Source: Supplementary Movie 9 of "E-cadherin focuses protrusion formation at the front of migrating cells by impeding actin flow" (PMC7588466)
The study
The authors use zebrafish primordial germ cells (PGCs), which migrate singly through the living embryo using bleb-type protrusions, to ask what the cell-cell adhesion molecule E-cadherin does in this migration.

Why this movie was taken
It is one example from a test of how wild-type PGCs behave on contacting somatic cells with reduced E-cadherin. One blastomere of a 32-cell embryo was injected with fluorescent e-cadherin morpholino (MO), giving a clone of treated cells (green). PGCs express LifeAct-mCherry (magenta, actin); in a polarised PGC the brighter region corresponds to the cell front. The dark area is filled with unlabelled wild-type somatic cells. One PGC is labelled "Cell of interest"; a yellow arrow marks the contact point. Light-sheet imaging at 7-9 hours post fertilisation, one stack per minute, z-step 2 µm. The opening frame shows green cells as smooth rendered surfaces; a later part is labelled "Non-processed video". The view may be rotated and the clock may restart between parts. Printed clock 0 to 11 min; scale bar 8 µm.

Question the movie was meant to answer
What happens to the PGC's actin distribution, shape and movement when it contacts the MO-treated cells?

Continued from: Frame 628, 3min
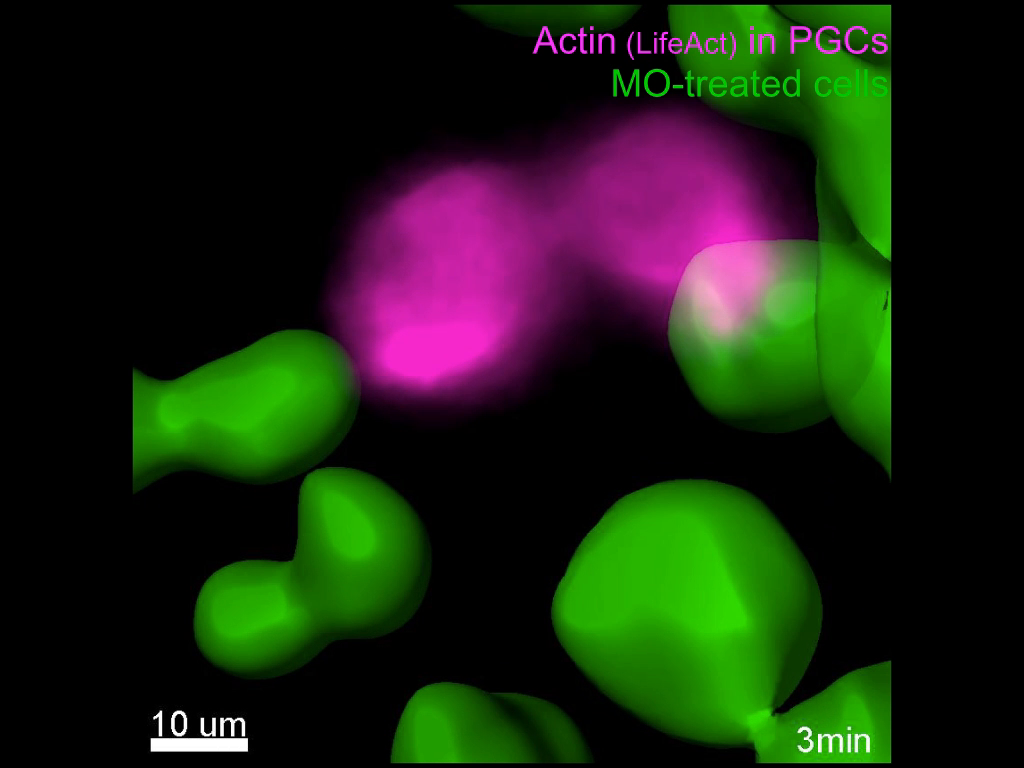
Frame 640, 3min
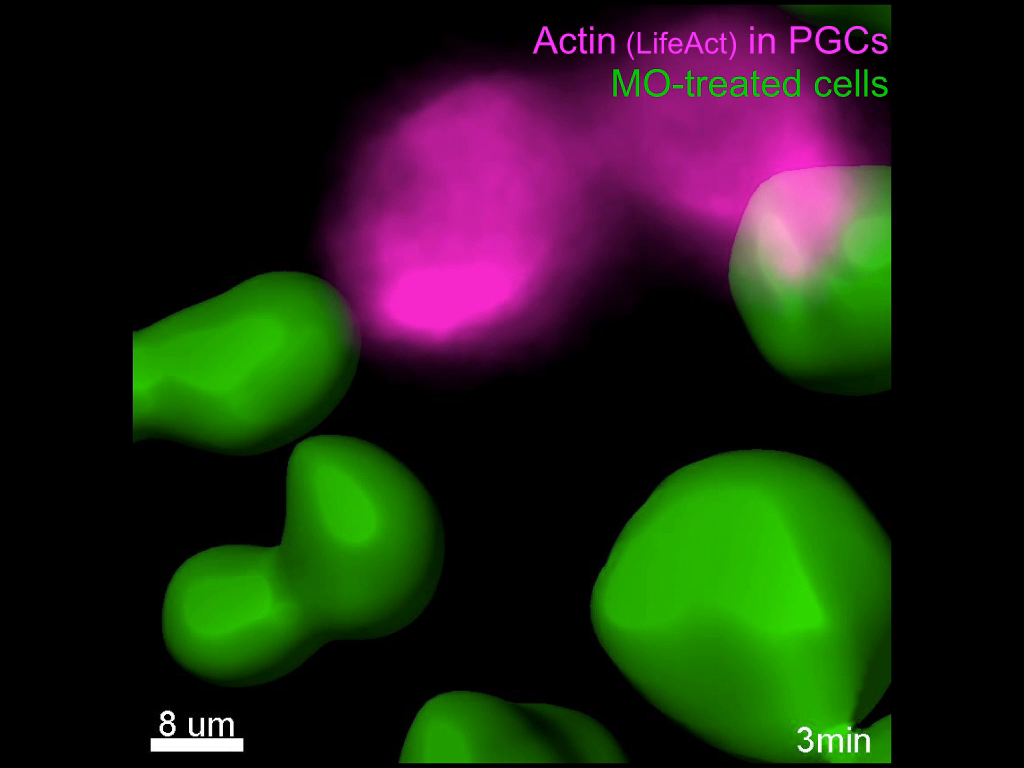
Neither PGC shows a detectable response, because the same 3-min cells are being enlarged and shifted as the view closes in on the tested cell. At the new scale its body is still about 21 µm wide and its LifeAct-rich band about 11 µm long, so the PGC has neither dispersed its front nor begun to relocate it. The other PGC keeps the same overlap with its treated neighbour.

From this turned angle the band's near end lies about 3.5 µm from the treated neighbour, roughly 1 µm less than in the earlier view, so the apparent gap depends on viewing direction and the front's flank may sit closer to the contact. Faint LifeAct signal reaches the treated cell's tip, consistent with membranes touching, although blur could also bridge so small a gap. If E-cadherin does anchor cortical actin flow here, this flank is where weakened coupling would probably act first, but that needs later stacks.

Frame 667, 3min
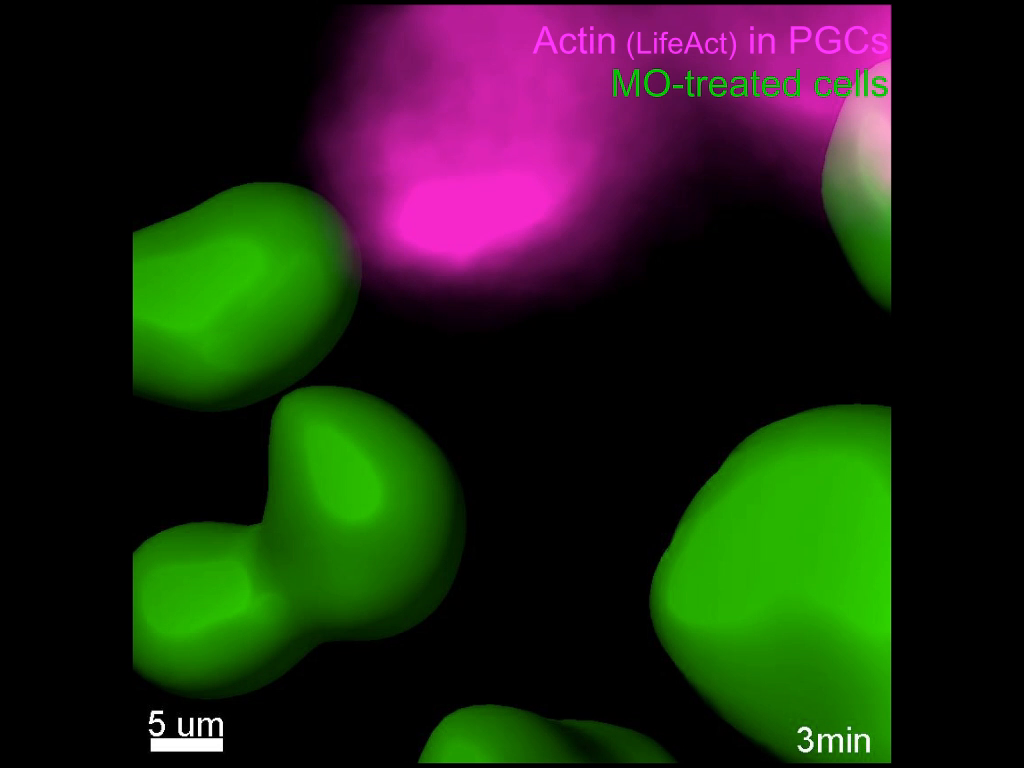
The tested PGC shows no detectable response in this interval. The same 3-min cells are being enlarged together by about a quarter, in step with the scale bar, while the PGC's LifeAct-rich band stays about 11 µm long and its near end remains about 3.5 µm from the treated neighbour. The front has therefore neither dispersed nor shifted along the cortex, and the treated cells keep their shapes and spacing.

The closer view leaves the PGC's contact flank and front in sight but cuts off its rear and most of the other PGC, so retraction of the cell body cannot be judged here. If weak E-cadherin coupling destabilises this front, later stacks should show the band fading or rebuilding on a side facing wild-type cells. A front that instead persists or extends past the neighbour would argue that one poorly adhesive contact is tolerated.

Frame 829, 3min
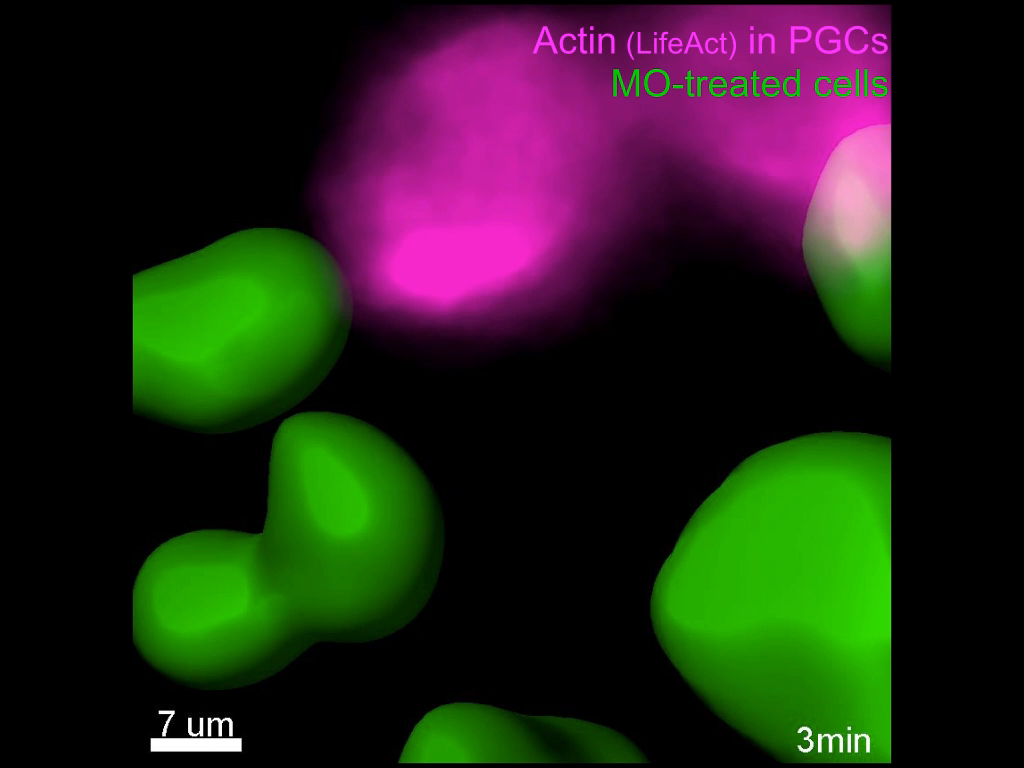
The tested PGC still shows no response to its treated neighbour. The same 3-min cells zoom in slightly, then back out together, and the LifeAct-rich band stays about 11 µm long with its near end about 4 µm from that neighbour. The treated cells also keep their shapes and spacing, so this remains the moment of contact rather than evidence that the front tolerates it.

The wider view brings most of the PGC's body back into sight, and its LifeAct is diffuse and moderate behind the band, with no second accumulation along the visible cortex. The cell therefore has a single front as the test begins, and no competing front is visible on another side. If weaker E-cadherin coupling makes it repolarise, a new actin patch should have to build up from this dimmer cortex, probably while the present band fades. The other PGC keeps its overlap with its own treated neighbour.

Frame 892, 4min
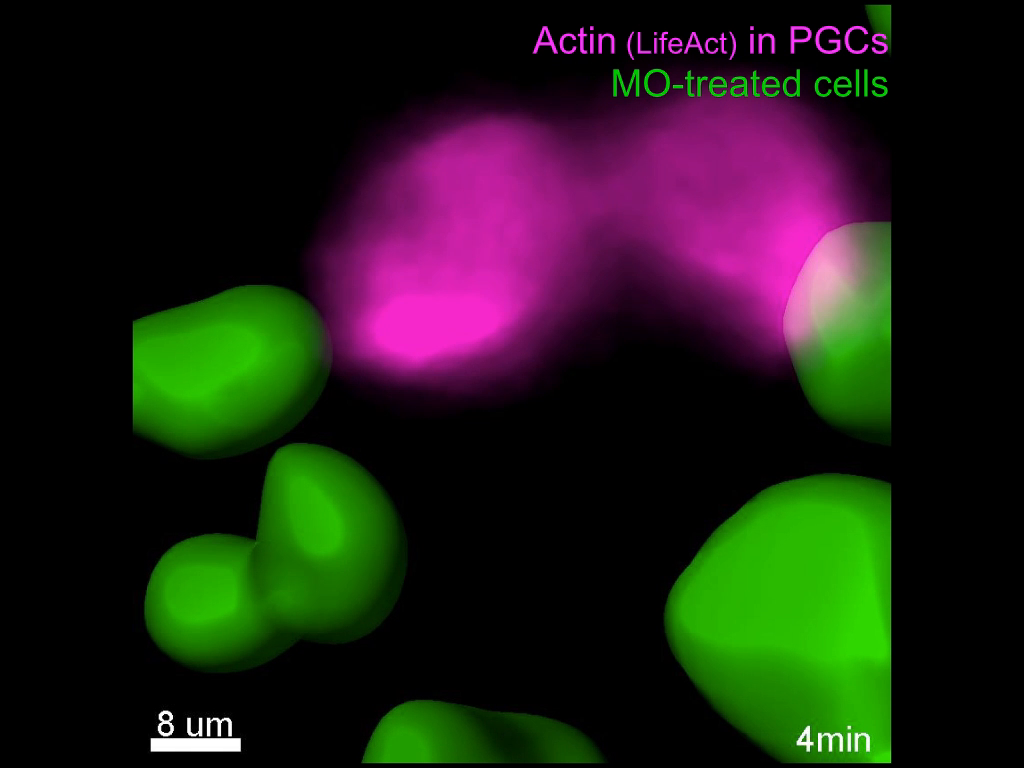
The tested PGC has still not visibly responded to its treated neighbour. Although the clock now reads 4 min, every cell changes smoothly with the zooming and slightly turning view and the LifeAct texture persists, so this is probably still the 3-min stack and cannot show that the front survived a minute of contact. The actin band remains about 11–12 µm long, 4–5 µm from that neighbour, and the full body now in sight is rounded and dimmer behind it, with no second accumulation and no retracting tail.

The turn is more informative for the other PGC. More of its actin-rich edge emerges from behind or within its treated neighbour's outline, forming a bright zone alongside that cell. This supports my view that part of the overlap was depth projection, and suggests this PGC is also polarised toward a treated cell. Dim signal still bridges the two PGC bodies, so close apposition remains likely.

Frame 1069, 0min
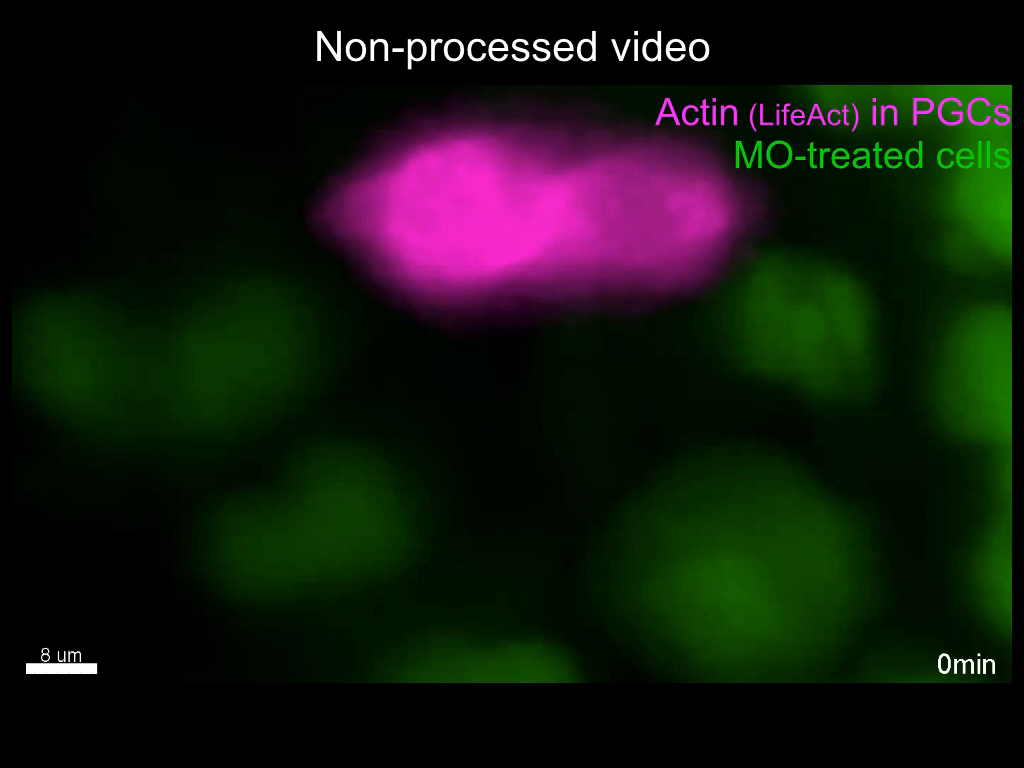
The tested PGC loses its actin front within about a minute of the marked contact, briefly builds another, and ends without one. In the 4 min stack the LifeAct band has gone, although that end stretches about 3 µm further past the treated neighbour. At 5 min a small accumulation lies close to that neighbour, which has itself shifted 2–3 µm under the PGC; at 6 min LifeAct is diffuse in an oval body. A patch about 10 µm long forms at 7 min, roughly a quarter-turn round from the contact. It gives way at 8 min to a tapered protrusion into wild-type-filled tissue, with actin at its tip by 9 min. By 10–11 min LifeAct is diffuse again, the protrusion has shortened, and the opposite end reaches a second treated cell. The body centre moved about 5 µm toward the treated cells after 9 min, so reorienting brought no escape.

E-cadherin is thought to act as friction on rearward actin flow (PMC9337749), so weak coupling could let actin drain from the front. PGCs also lose polarity spontaneously (PMC8260996), and the companion lost its own front by 4 min, then rebuilt one facing the tested PGC by 9 min. A nearly dark gap at 7–8 min strongly supports two PGCs.

The unprocessed sequence now restarts before contact, so its bright actin is not recovery; treated-cell fluorescence matches the rendered clone.

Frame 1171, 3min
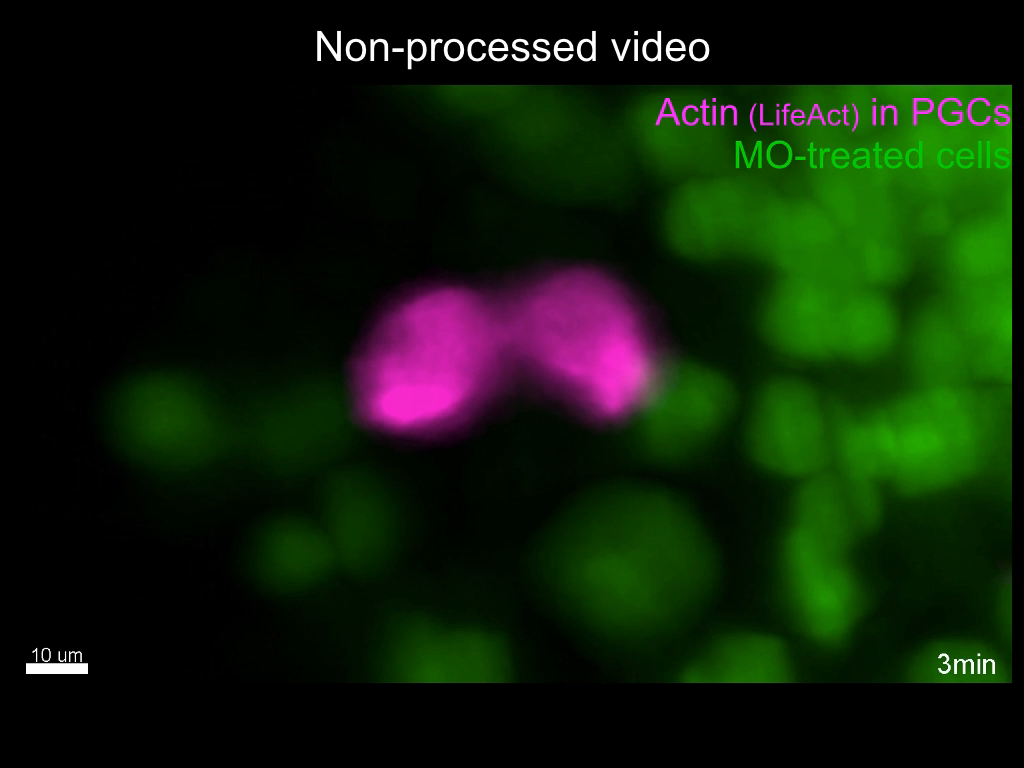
The unprocessed fluorescence confirms that the two PGCs polarise one after the other, before the tested cell's marked contact. The PGC beside the original treated cell builds its actin-rich front first, by the 1 min stack. One stack later the tested PGC, until then bright throughout, gathers LifeAct into a patch on its far, lower flank. In the 3 min stack this patch narrows to a thin band while the companion's front dims, so both changes are real rather than products of surface rendering. The final shrinkage is only the view zooming out.

The tested PGC's treated neighbour is faint, but its signal reaches the PGC's edge beside the band. That supports close apposition, although blur prevents proof of membrane contact. The companion's front overlaps its treated neighbour from 1 min onward and weakens only later, which could reflect poor actin anchoring or ordinary front turnover.

A two-lobed treated body nearby also resolves into two rounded bodies, probably by late division or two cells separating. Dim signal still bridges the PGCs' rears.

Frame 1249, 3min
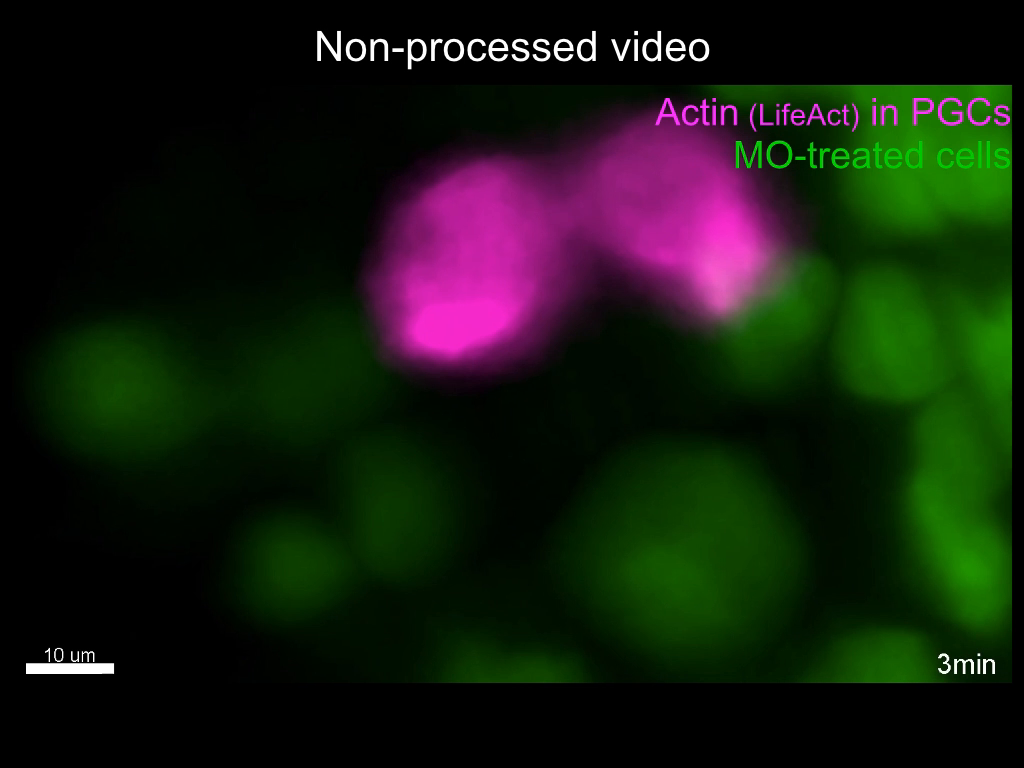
Neither PGC detectably responds here. The same 3-min cells are being viewed farther away, turned and then enlarged, and the LifeAct pattern changes only as a rotated object would. The tested PGC keeps one actin-rich front on its lower flank, about 11–12 µm long, with a dimmer body behind it, so it is still polarised as contact begins and has not started to relocate its front.

The turn helps to judge the contacts in the unprocessed signal. The tested PGC's faint treated neighbour still reaches the edge beside the band, which supports real apposition. The companion's actin-rich edge, in contrast, overlaps its treated neighbour increasingly as the view turns. Its overlap from 1 min, which I used to time possible contact, therefore includes depth projection and cannot show when they touched, although the two may well be pressed together. Dim signal still bridges the PGCs' rears.

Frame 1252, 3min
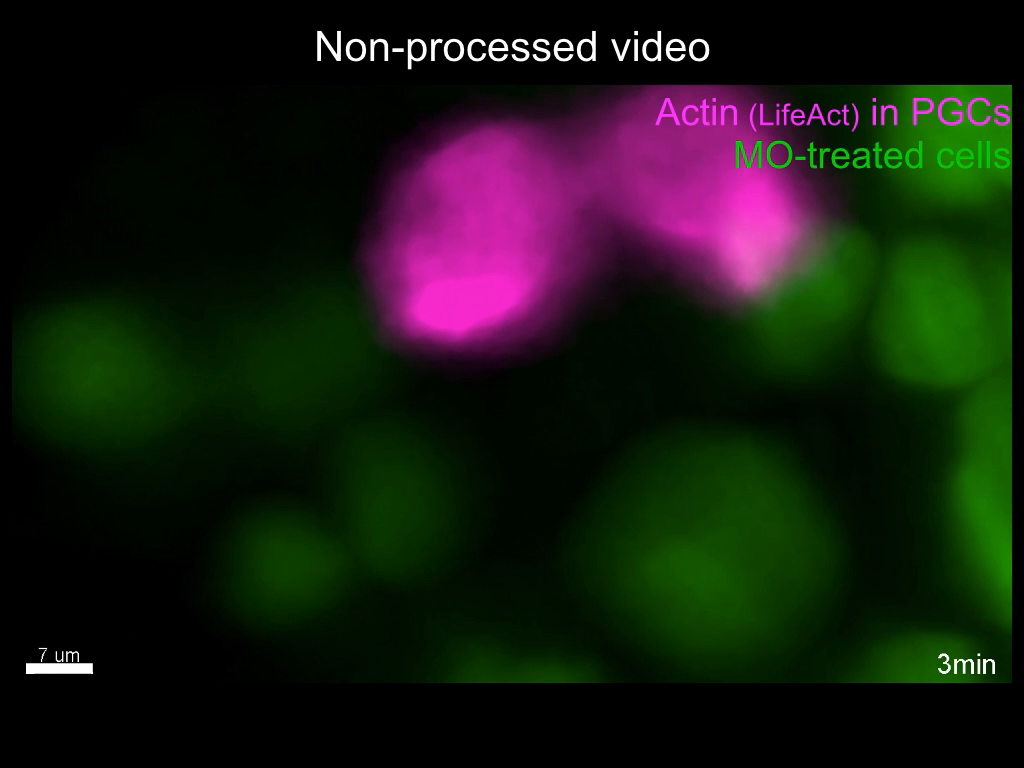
Neither PGC responds in this interval. The same 3-min cells are being enlarged by about a tenth, in step with the scale bar, and the fine LifeAct texture persists. The tested PGC keeps its single front, an actin band about 11 µm long beside the faint treated neighbour, with diffuse LifeAct behind it. The companion keeps its actin-rich edge overlapping its own treated cell.

The unprocessed signal does add one caution about the neighbours. Treated cells around the tested PGC fluoresce more weakly than those in the mass beyond its companion. They may have inherited less morpholino and so kept more E-cadherin, but greater depth or uneven illumination could also dim them, so brightness cannot rank their adhesiveness. The rapid loss of this front and the later actin patch on another side, seen in the rendered sequence, still await confirmation in the unprocessed stacks after 3 min.

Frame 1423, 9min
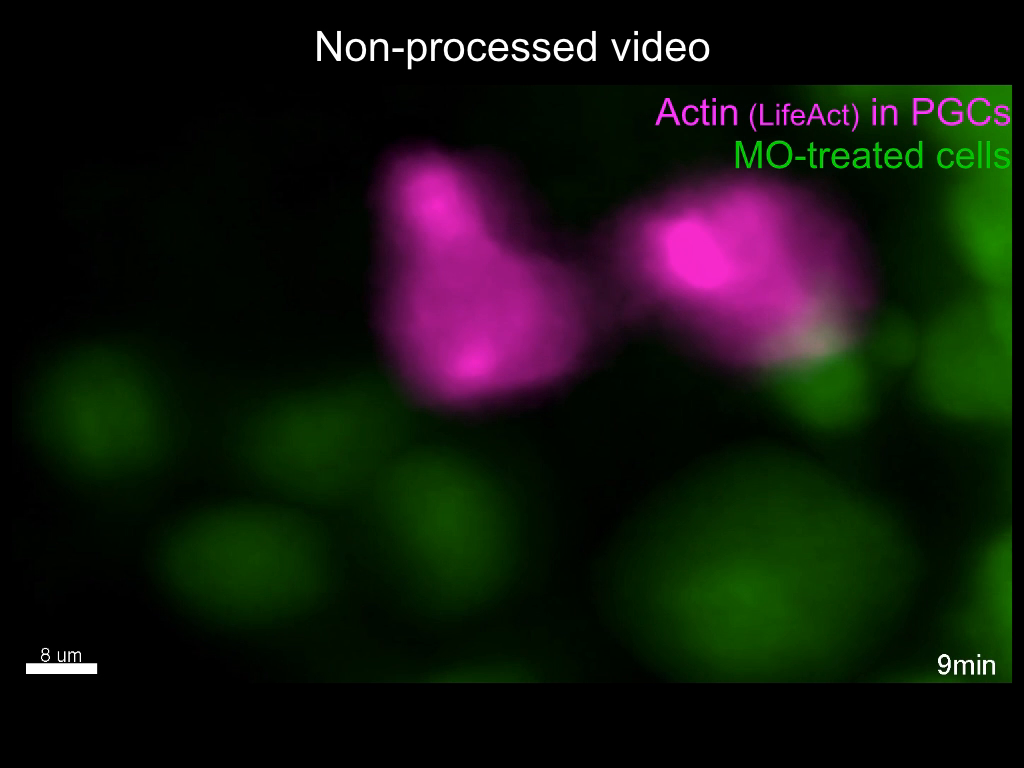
The unprocessed stacks confirm that the tested PGC dismantles its first front within about a minute of contact, then builds another elsewhere. Its actin band is already gone in the 4 min stack, while that end stretches a little further past the treated neighbour. Apart from a small accumulation at 5 min, LifeAct stays diffuse through 6 min, so the cell probably passes through an apolar phase. A compact patch appears in the 7 min stack, about a quarter-turn from the contact, and disperses by 8 min as the body tapers. By 9 min a protrusion roughly 10 µm long reaches into wild-type-filled tissue, with LifeAct at its tip. The second front is weak: a smaller actin patch appears at the old end too, and the body stays within a few micrometres of its treated neighbours. Weak coupling to treated cells could explain the collapse, but so could spontaneous tumbling.

The companion also loses its front beside its treated neighbour in the 4 min stack, then concentrates actin on the side facing the tested PGC by 8–9 min. Both fronts collapsing together leaves room for a shared cause. Signal between the PGCs falls almost to background at 7–8 min and returns at 9 min, which confirms two cells that separate and then close up again in this view.

